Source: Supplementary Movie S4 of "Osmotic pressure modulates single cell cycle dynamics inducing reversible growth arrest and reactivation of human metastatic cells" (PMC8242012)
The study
The authors raise the osmotic pressure of the culture medium with 300 Da polyethylene glycol (PEG 300) and use time-lapse imaging to follow the cell cycle, nuclear size, proliferation and migration of human metastatic breast cancer cells.

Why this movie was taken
It follows one field of MDA-MB-231 cells carrying the FUCCI2 cell cycle reporter (MDA-FUCCI2) in the PEG+ group. Cells were seeded in PEG+ medium (1.5% wt/vol PEG 300, 380 mOsm/kg) 24 h before imaging and stay in it for about the first 90 h; the medium is then replaced with standard medium (320 mOsm/kg) for about another 90 h. Single panel, phase contrast (grey) overlaid with nuclear fluorescence: red is mCherry-hCdt1 (alone in G1), green is mVenus-hGeminin (present in S/G2/M); yellow is red and green overlapping. 10x objective, one image every 30 min; the printed clock runs from 0 to 182 h. Scale bar 200 µm.

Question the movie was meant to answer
How do cell number and the cell cycle reporter colours behave under raised osmotic pressure, and do they differ after the medium is replaced?

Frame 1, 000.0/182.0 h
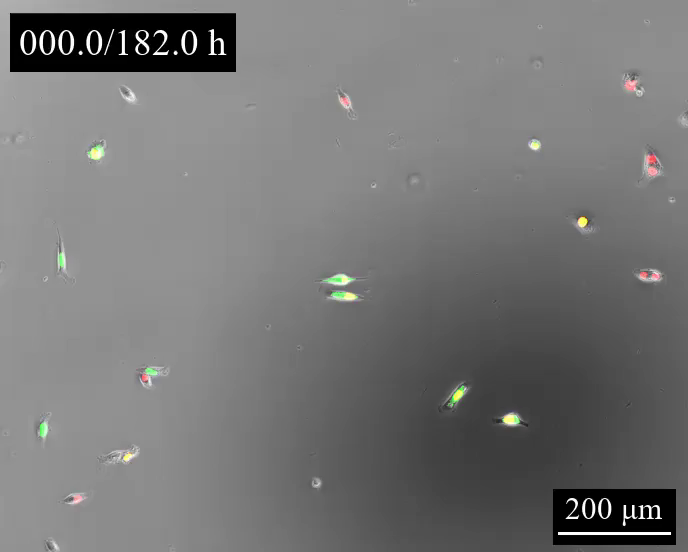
These are MDA-MB-231 cells, motile, mesenchymal-like breast cancer cells that normally alternate growth, DNA replication and division while crawling as individuals. FUCCI2 reads out that cycle through timed proteolysis: in G1, APC/C-Cdh1 destroys the geminin fragment and hCdt1 accumulates; at S-phase entry, SCF-Skp2 removes hCdt1 and geminin builds up until late mitosis. Overlap usually marks the G1/S transition, when the two pools briefly coexist.

Raised osmolality draws water out of cells, concentrating their contents; known responses include ion uptake to restore volume, stress-kinase signalling and checkpoint delays. The experiment asks whether sustained 380 mOsm/kg slows cycling, and whether return to 320 reverses this.

After 24 h in PEG, the population is sparse, roughly twenty cells, yet many are attached and spindle-shaped with extended processes, so adhesion and polarity persist. They are unsynchronised: some nuclei carry hCdt1 alone, others geminin alone, and a sizeable share both. That overlap could reflect slow G1/S passage or incomplete hCdt1 degradation, though a single frame, with bright signal and geminin signal extending beyond the nucleus in places, cannot decide. A few hCdt1-positive cells show two nuclei, either binucleate or closely apposed sisters. One small, rounded double-positive cell may be mitotic, poorly attached or dying.

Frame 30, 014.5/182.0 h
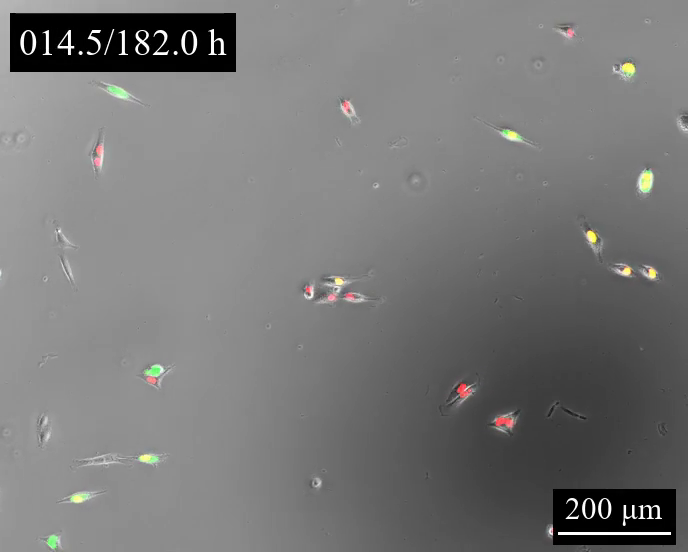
The population is cycling, not arrested, at 380 mOsm/kg: at least six cells divided in this interval. A polarised, double-positive cell retracted into a sphere by 5 h, had split by 7 h and had lost geminin by 12 h, leaving hCdt1-positive daughters. That sequence fits mitotic rounding, then APC/C-driven geminin destruction and G1 entry. Two geminin-positive cells instead left daughters with neither signal, perhaps through weak hCdt1 expression or slow re-accumulation.

Other cells entered S phase: hCdt1-only nuclei gained geminin, including a daughter of the first central division within about 12 h.

Overlap is therefore not a reliable G1/S mark here. Double-positive cells divided directly, and one stayed double-positive for all 14.5 h, so hCdt1 probably persists, or returns, during S/G2/M. One earlier two-nucleus cell proved to be sisters, which separated and later gained geminin together; the small rounded double-positive cell simply spread and elongated. Without a control, we cannot say whether cycling is slowed.

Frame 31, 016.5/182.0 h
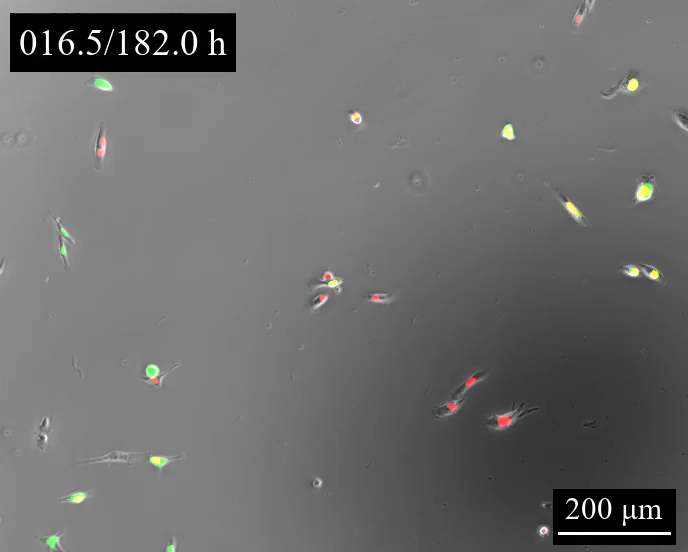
Cells keep entering S phase in PEG. The two sisters near the left edge that had neither reporter are now both geminin-positive, with no visible hCdt1 beforehand. They turned on together, as sisters with similar G1 lengths would. This favours weak hCdt1 expression, or a G1 too short for it to build up, so lack of signal does not mean exit from the cycle.

One geminin-positive cell, still touching its hCdt1-positive neighbour, has rounded into a sphere. This is probably mitotic entry, though no division is visible yet. A small hCdt1-bearing cell has also rounded up, but with little geminin, so weak adhesion or stress is as likely as mitosis.

The two-nucleus hCdt1 figures at lower right are newborn pairs, not old binucleate cells: the sisters from the 7 h division have now crawled apart. Their neighbour, the product of a division near 9.5 h, has extended branched protrusions and still shows no separation, so its two halves may be tightly apposed sisters or have failed cytokinesis. Active repositioning in the central cluster also shows that motility persists.

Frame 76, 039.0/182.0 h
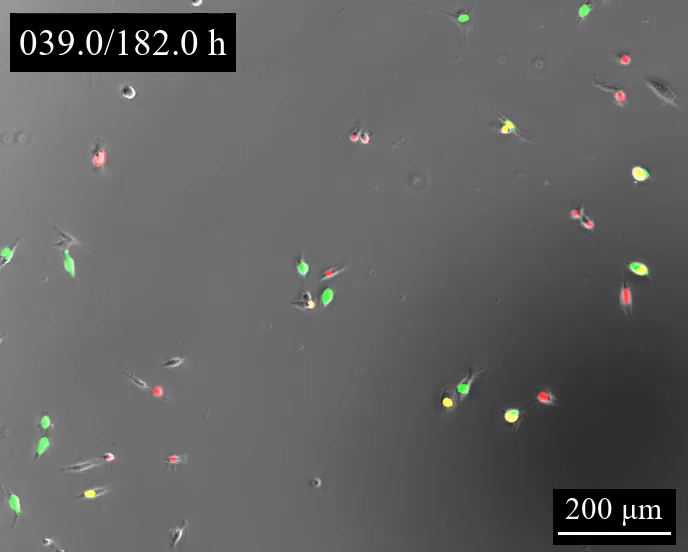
The population keeps proliferating at 380 mOsm/kg, rising from under thirty cells to nearly forty, partly by crawling in. Both halves of the cycle complete in PEG. The small rounded hCdt1 cell was not dying: it gained geminin and spread by 18 h, split by 36 h and left hCdt1-only daughters by 37 h. A division finished by 18 h gave hCdt1-only daughters that are now both double-positive.

The geminin-positive sphere from 16.5 h was mitotic, and left daughters with neither reporter by 18–19 h. At lower right, the closely apposed pair has separated, so cytokinesis was complete. One of that pair has gained geminin while the other has not; in the neighbouring pair, one cell has cleared hCdt1, so Skp2-type degradation works, unevenly.

Some cycles falter. A spindle-shaped double-positive cell lost geminin at 20 h with no visible division, suggesting mitotic bypass. Another stayed rounded and double-positive from about 17.5 to 34 h, then partly re-spread undivided. A third rounded, lost geminin and remains a bright sphere, probably failed mitosis or death. Whether PEG causes these needs a control.

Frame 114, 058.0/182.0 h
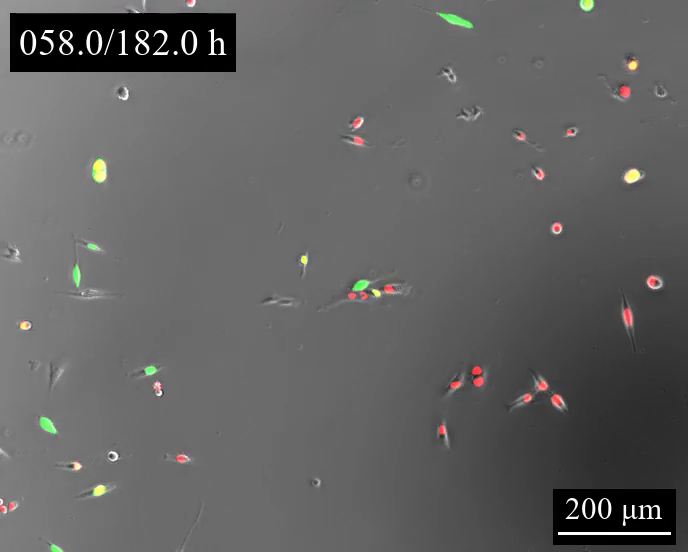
The population keeps completing cycles at 380 mOsm/kg, rising from nearly forty to over fifty cells. Its reporter-negative phase now looks partly like an early-G1 lag: a geminin-only cell in the lower right cluster rounded by 42 h, left two unlabelled daughters by 44.5 h, and both carried hCdt1 by 47.5 h. Another unlabelled pair, born at 48 h in the upper field, took until 55–56 h. This weakens my emphasis on poor hCdt1 expression or very short G1; destroyed geminin probably leaves cells dark until hCdt1 rebuilds.

Double-positive cells divide too, but at least one was slow: it was spherical from about 49.5 h to past 52.5 h, still kept geminin in two touching bodies at 54.5 h, and showed two adjacent hCdt1 nuclei by 56 h, suggesting prolonged mitosis. Near the right edge, a cell lost geminin between 45.5 and 47 h without visible division, then rounded with hCdt1 alone, so that rounding is probably detachment or stress. Two others remained double-positive for all 19 h, consistent with S/G2 delay.

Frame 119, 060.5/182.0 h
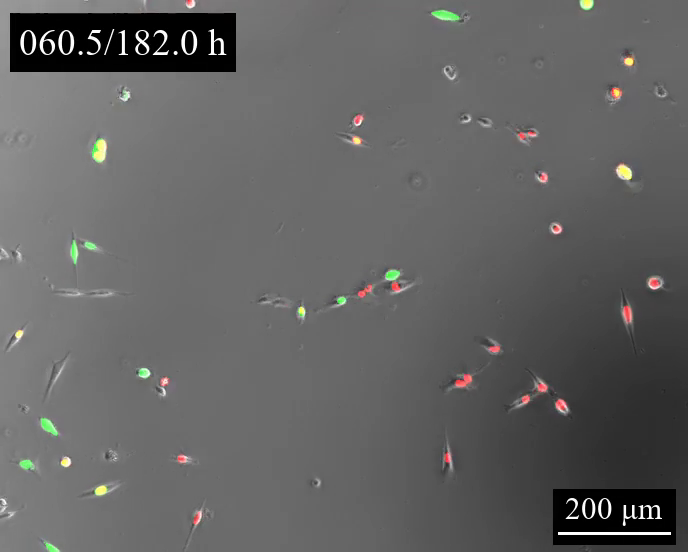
No new rounding-and-split is seen in these 2.5 h, although two unlabelled sister pairs in the upper field, freshly born from geminin-only cells, are separating. Cells still advance into S phase at 380 mOsm/kg. Near the upper right edge, an hCdt1-only cell gains geminin at 60 h. One of the upper-field hCdt1 pair follows at 60.5 h, while its neighbour keeps hCdt1 alone. In the central cluster, a small double-positive cell appears to clear hCdt1 as it squeezes past its neighbours, as Skp2-type degradation would produce.

Motility remains strong. In the lower right cluster, an hCdt1 cell crawls past two closely apposed nuclei, the product of the slow mitosis, which travel together with a shared trailing process. This suggests incomplete cytokinesis, although tightly attached sisters remain possible.

Rounding is again ambiguous. At lower left, one double-positive spindle becomes a sphere, possibly entering mitosis, whereas a rounded double-positive cell near the left edge re-spreads undivided. Nearby, an unlabelled sphere collapses into a granular remnant by 59.5 h, probably dying; any link to PEG is untested here.

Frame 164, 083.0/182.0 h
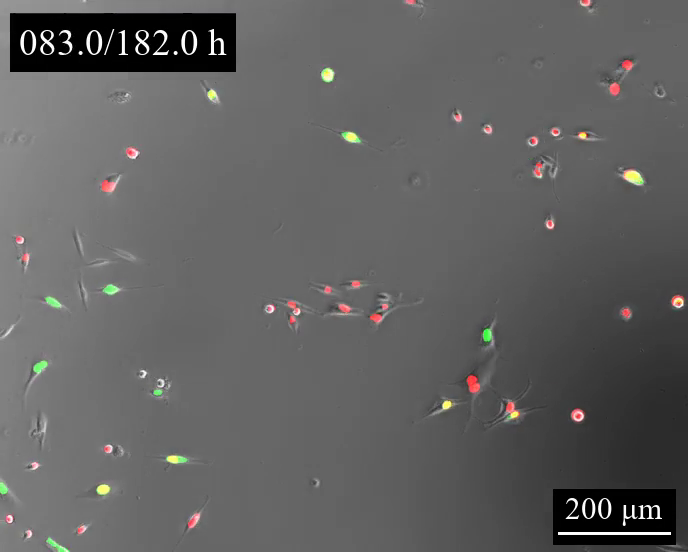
The population still completes cycles in PEG, reaching about sixty cells, but it drifts toward G1: hCdt1-only cells rise from about half to nearly two-thirds of labelled cells. In the central cluster, a geminin-positive cell rounded by 64.5 h and left two unlabelled daughters by 66.5 h; another sphere divided by 74 h. At lower right, an hCdt1 cell gained geminin by 68 h but cleared hCdt1 only by 83 h, so overlap can mark a slow hand-over in a normally progressing cell.

On the left, an unlabelled spindle pair gained geminin without visible hCdt1, while two geminin-positive neighbours produced four daughters still dark at 83 h. This revives weak hCdt1 expression, perhaps inherited, which my 58 h note played down.

Other cycles look abnormal. Two upper-right double-positive cells lost geminin without visible division, consistent with mitotic bypass. A large upper-left cell divided near 72 h, leaving one daughter with a single hCdt1 nucleus and one with two. One lower-right cell, now broadly spread around two large hCdt1 nuclei, looks binucleate. Several small hCdt1-only cells stay rounded for hours, suggesting weakly attached G1 cells, not mitosis.

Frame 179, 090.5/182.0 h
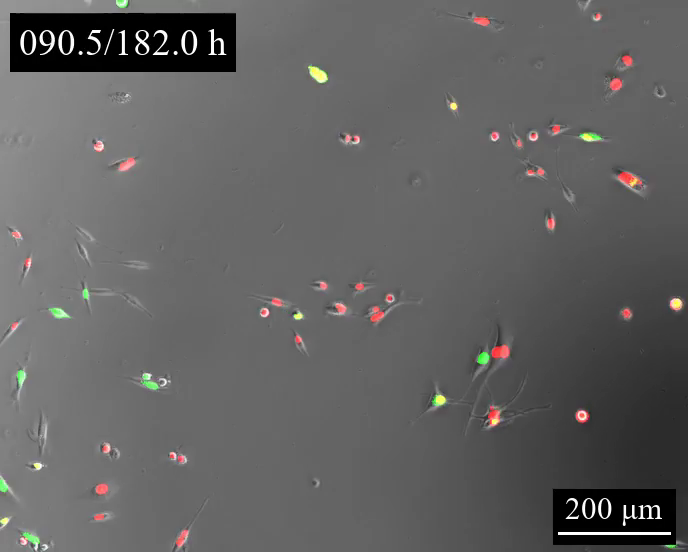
The population is still cycling as the PEG phase ends, but it is now mostly in G1: about two-thirds of labelled cells carry hCdt1 alone. Two double-positive spindles, one upper-central and one lower-left, rounded and split into hCdt1-only daughters within about 1.5 h, so mitosis can be brisk at 380 mOsm/kg. A geminin-only cell on the left instead left unlabelled daughters by 85.5 h, while a dark neighbour gained geminin directly by 87 h. This strengthens the idea that lineages differ in hCdt1 expression. Several hCdt1 cells also gained geminin, consistent with S-phase entry.

Other cycles still fail to divide. A flat lower-left cell lost geminin by 85 h without rounding, as premature APC/C-Cdh1 activation in G2 could produce. An upper double-positive sphere stayed round for at least 6.5 h, then began re-spreading undivided. The lower-right two-nucleus cell migrated with its nuclei together, supporting binucleation.

The hCdt1 signal disappears from the whole field for one frame at 84 h, an imaging dropout and not degradation; overlap also flickers in some rounded cells, so their geminin state is unreliable.

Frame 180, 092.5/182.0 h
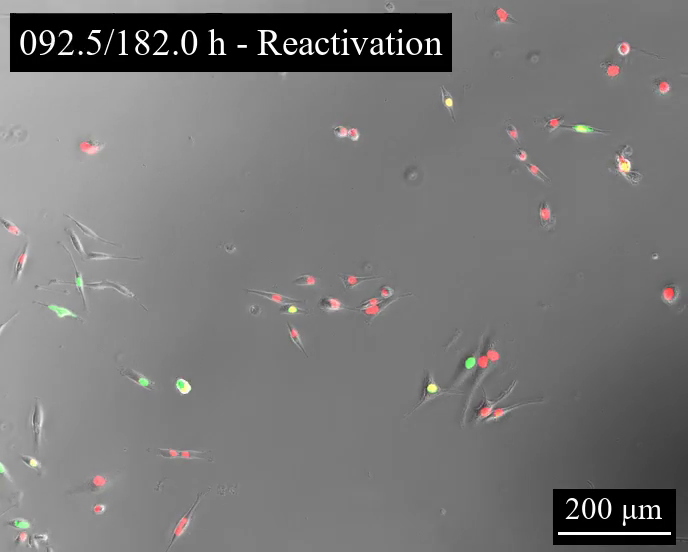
The medium has just been exchanged ("Reactivation"), and the first visible effect is mechanical: the fluid change probably swept off poorly anchored cells. The large double-positive cell in the upper field has gone, as have several rounded hCdt1 cells in the central, upper-right and lower-right regions. Their loss supports weak attachment, and means the drop in cell number need not reflect death. A double-positive sphere on the left has no traceable parent and may have resettled there.

Most anchored cells keep their reporter state, so there is no wave of S-phase entry yet, as expected this soon. Shape changes faster: the lower-left rounded hCdt1 pair has flattened into a spindle, and a small double-positive cell in the central cluster has elongated. Falling osmolality should draw water into cells and may promote spreading, but the fluid exchange and ordinary motility are alternatives. The rounded right-edge cell now shows hCdt1 alone, without visible division, whereas a large upper-right cell has contracted into irregular blebs, suggesting stress or dying.

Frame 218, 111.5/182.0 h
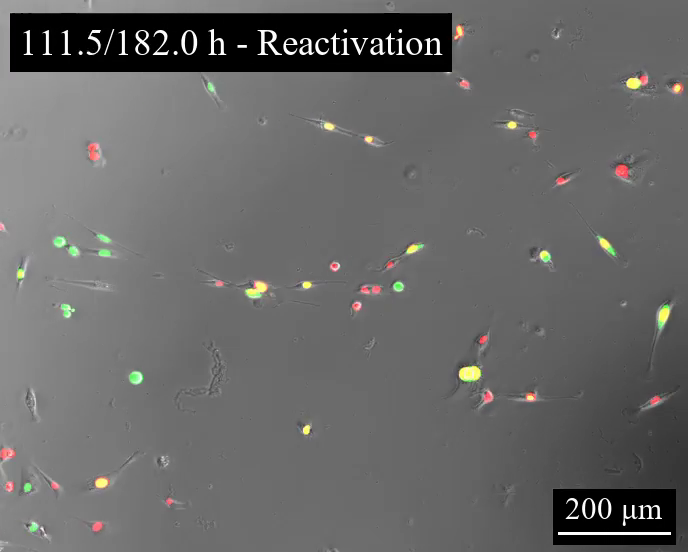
The population shifts toward S/G2 in the 19 h after the medium change: geminin-bearing cells rise from about 30% to 57% of labelled cells, while labelled number stays near 45. hCdt1-only cells fall from about 31 to 20 as double-positive cells more than double, so G1 cells are entering S phase; slow G2 exit alone would not empty the G1 pool. Relief of a G1 delay by dilution fits, but no PEG control runs alongside.

Several entries are traceable. The rounded upper-field hCdt1 pair spreads by 102 h, and both cells are double-positive by 111.5 h. Left-side dark cells gain geminin by 99 h without visible hCdt1; two are now spheres, possibly entering mitosis. In the lower-right two-nucleus cell, both nuclei gain geminin within about 2 h, as a shared cytoplasm would produce.

The right-edge cell, which earlier lost geminin undivided, re-spreads and regains it by 105 h, suggesting endoreplication. The blebbing upper-right cell was not dying, correcting my last note: it stayed round until about 107.5 h, lost geminin by 109 h and re-spread undivided, consistent with mitotic slippage. A left geminin-positive cell instead broke into small, still-labelled bodies, probably failed mitosis or apoptosis.

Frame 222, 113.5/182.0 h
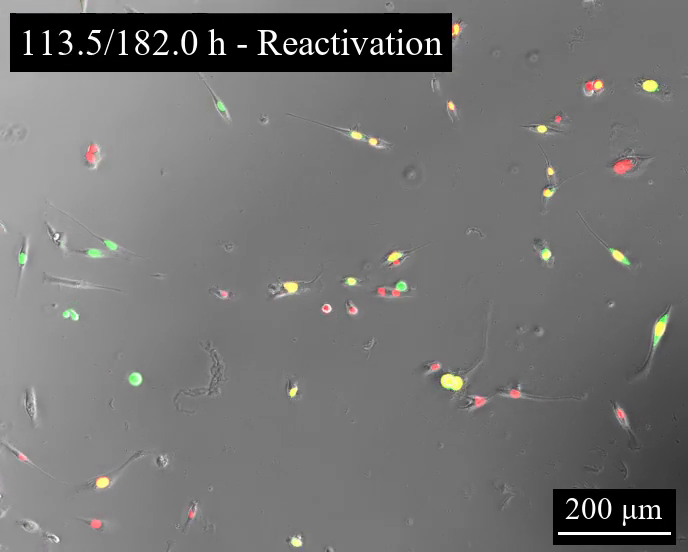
Cells move through both S-phase entry and mitotic exit within these 2 h. At upper right, two hCdt1-only spindles gain geminin, one by 112 h and the other by 113 h, and a small cell higher up also becomes double-positive. At the left edge, a double-positive cell keeps geminin but clears hCdt1, as expected when Skp2-type degradation catches up after S-phase entry.

The two adjacent geminin-positive spheres on the left, which had crawled as separate spindles for hours, were indeed neighbours in mitosis: both lose geminin between 112.5 and 113 h and start re-spreading without label. They again give dark, low-hCdt1 progeny, although crowding hides how many daughters form. Two other geminin-positive spheres, one lower left and one central, stay round and undivided, so delay or failure remains possible.

The large upper-right cell that re-spread undivided holds hCdt1 alone over an enlarged area, consistent with tetraploid G1 after slippage. The lower-right two-nucleus cell stays double-positive and undivided. Several lower-left cells reach the field edge and disappear, so counts partly reflect migration.

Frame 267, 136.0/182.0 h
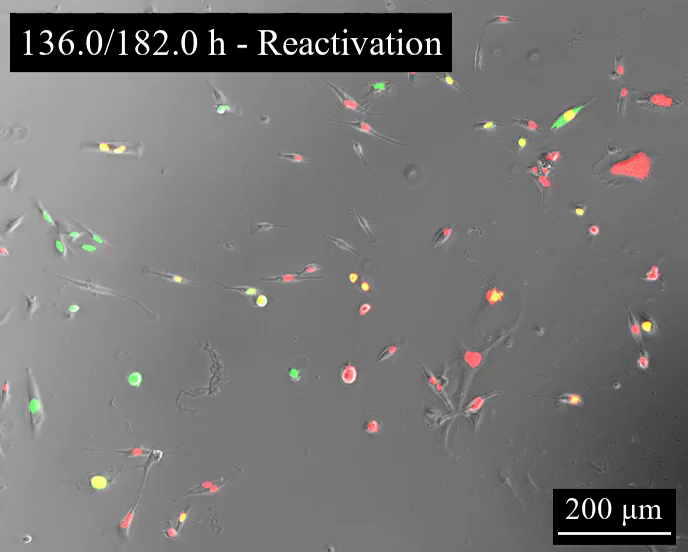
The cells that built up in S/G2 after the medium change now divide. Labelled number rises from just over forty to about sixty, partly by migration, and the geminin-bearing share falls from about two-thirds to under half as hCdt1-only daughters appear. A G2 block alone is therefore less likely, though PEG's role remains unresolved without a control.

Extra genome copies do not always prevent mitosis. The lower-right two-nucleus cell rounded into one large sphere by 122 h and split near 126 h; by 130 h two large hCdt1-only daughters stand apart, and one regains some geminin by 136 h. The right-edge cell, suspected of endoreplication, probably became the double-positive sphere at 120.5 h and then a cluster of hCdt1 bodies by 122 h, which separated into three cells by 128 h, so this was probably a tripolar division. The upper-right slipped cell instead keeps hCdt1 alone, its labelled area spreading and contracting with the cell, consistent with G1 arrest.

On the left, dark cells gain geminin almost together by 136 h without visible hCdt1, again suggesting weak expression in a lineage. The lower-left geminin sphere has neither moved nor divided, so it is probably dead or arrested.

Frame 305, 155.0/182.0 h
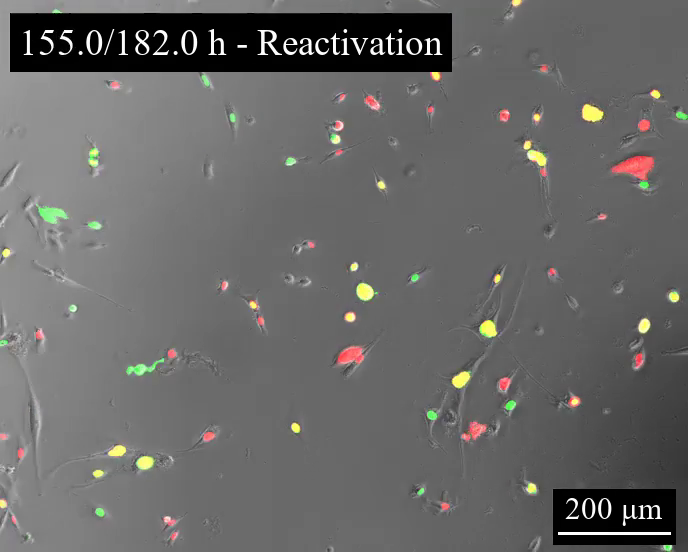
The population swings further into S/G2, with geminin-bearing cells now a modest majority and labelled number passing seventy. Altered nuclei do not uniformly block re-entry. Both large daughters of the lower-right two-nucleus cell gain geminin, the lobed upper one by about 139 h and the other by about 145 h, and a big upper-right hCdt1 nucleus does so by 148.5 h. None visibly divides, so they may keep replicating without separating their genomes. The slipped neighbour stays in hCdt1-only G1, now about 46 h, perhaps held by a p53-independent brake, since MDA-MB-231 carry mutant p53.

In the central cluster, two double-positive nuclei draw together and become one large sphere by 155 h, as a binucleate cell entering mitosis would; cell fusion is possible.

At lower left, geminin in a long spindle fades over several hours and is gone by 154.5 h without rounding or a second daughter, suggesting mitotic bypass. The stalled geminin sphere is a chain of labelled bodies by 142.5 h, favouring death over arrest. Without a control, none of this can be assigned to PEG withdrawal.

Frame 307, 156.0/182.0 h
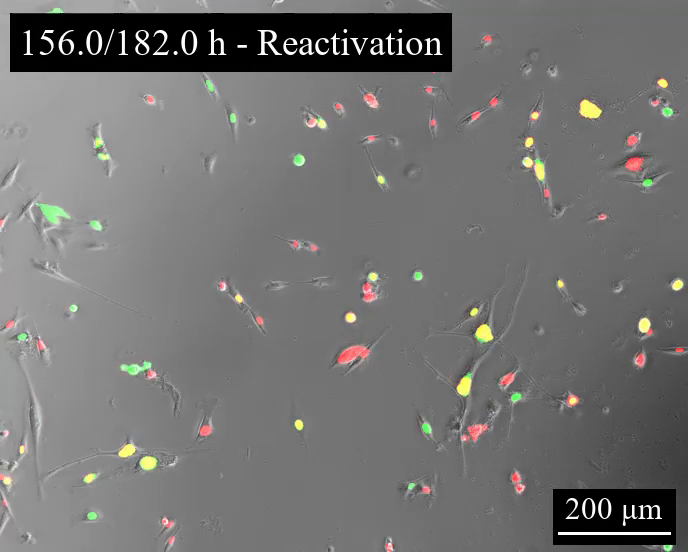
The central sphere formed when two double-positive nuclei came together has now left mitosis. It keeps geminin at 155.5 h, then resolves by 156 h into two touching hCdt1-only bodies. This strengthens the case for mitotic entry with pooled genomes, although it does not rule out prior fusion or prove that cytokinesis is complete. At lower right, a double-positive cell rounds by 155.5 h and leaves two hCdt1-only daughters by 156 h. Geminin is lost within 30 min in both, as rapid APC/C-driven degradation would produce, with hCdt1 carried through mitosis.

Two geminin-only cells, upper-central and right of centre, round up, probably approaching mitosis. An upper-right rounded hCdt1 cell opens into two connected spindles, probably separating sisters. Two pairs near the centre look like early-G1 sisters: one spreads unlabelled, while in the other the dark partner acquires hCdt1.

S-phase entry continues, as an hCdt1-only cell right of centre gains geminin. In the large upper-right cell, hCdt1 signal shrinks without geminin appearing; contraction or early hCdt1 loss could explain this.

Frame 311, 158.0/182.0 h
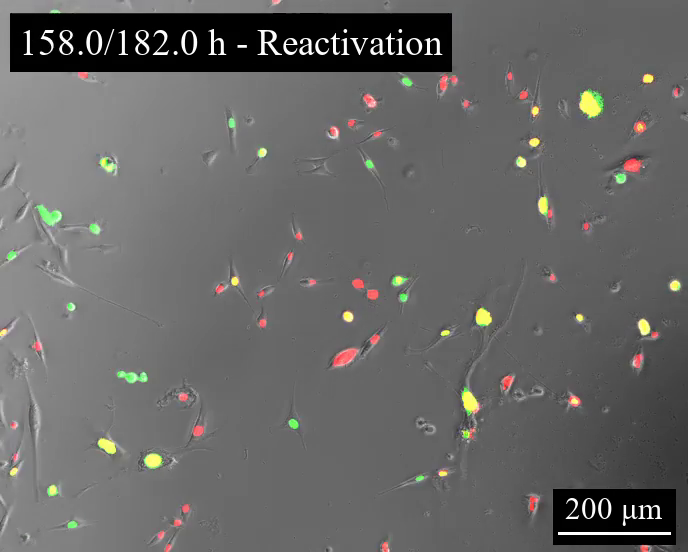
The S/G2 cells are now discharging into mitosis: three geminin-only cells lose the reporter and leave paired unlabelled bodies. The upper-central sphere splits by 156.5 h, and its dark daughters are spreading by 158 h. Two lower-right cells round up first and resolve only at 158 h. Geminin disappears as division proceeds, as APC/C-driven proteolysis would produce.

The unlabelled sister pair left of centre then shows the next step, with both cells acquiring hCdt1 by 157.5–158 h, supporting a brief dark lag in early G1. Meanwhile, two double-positive spindles clear hCdt1 but keep geminin, consistent with Skp2-type degradation during S phase.

The geminin-only sphere right of centre re-spreads undivided, so my expectation of mitosis there was wrong. The two hCdt1 bodies from the central pooled sphere move apart, making completed cytokinesis more likely. A granular hCdt1-bearing body at lower right shrinks to a mottled remnant, probably a dying cell.

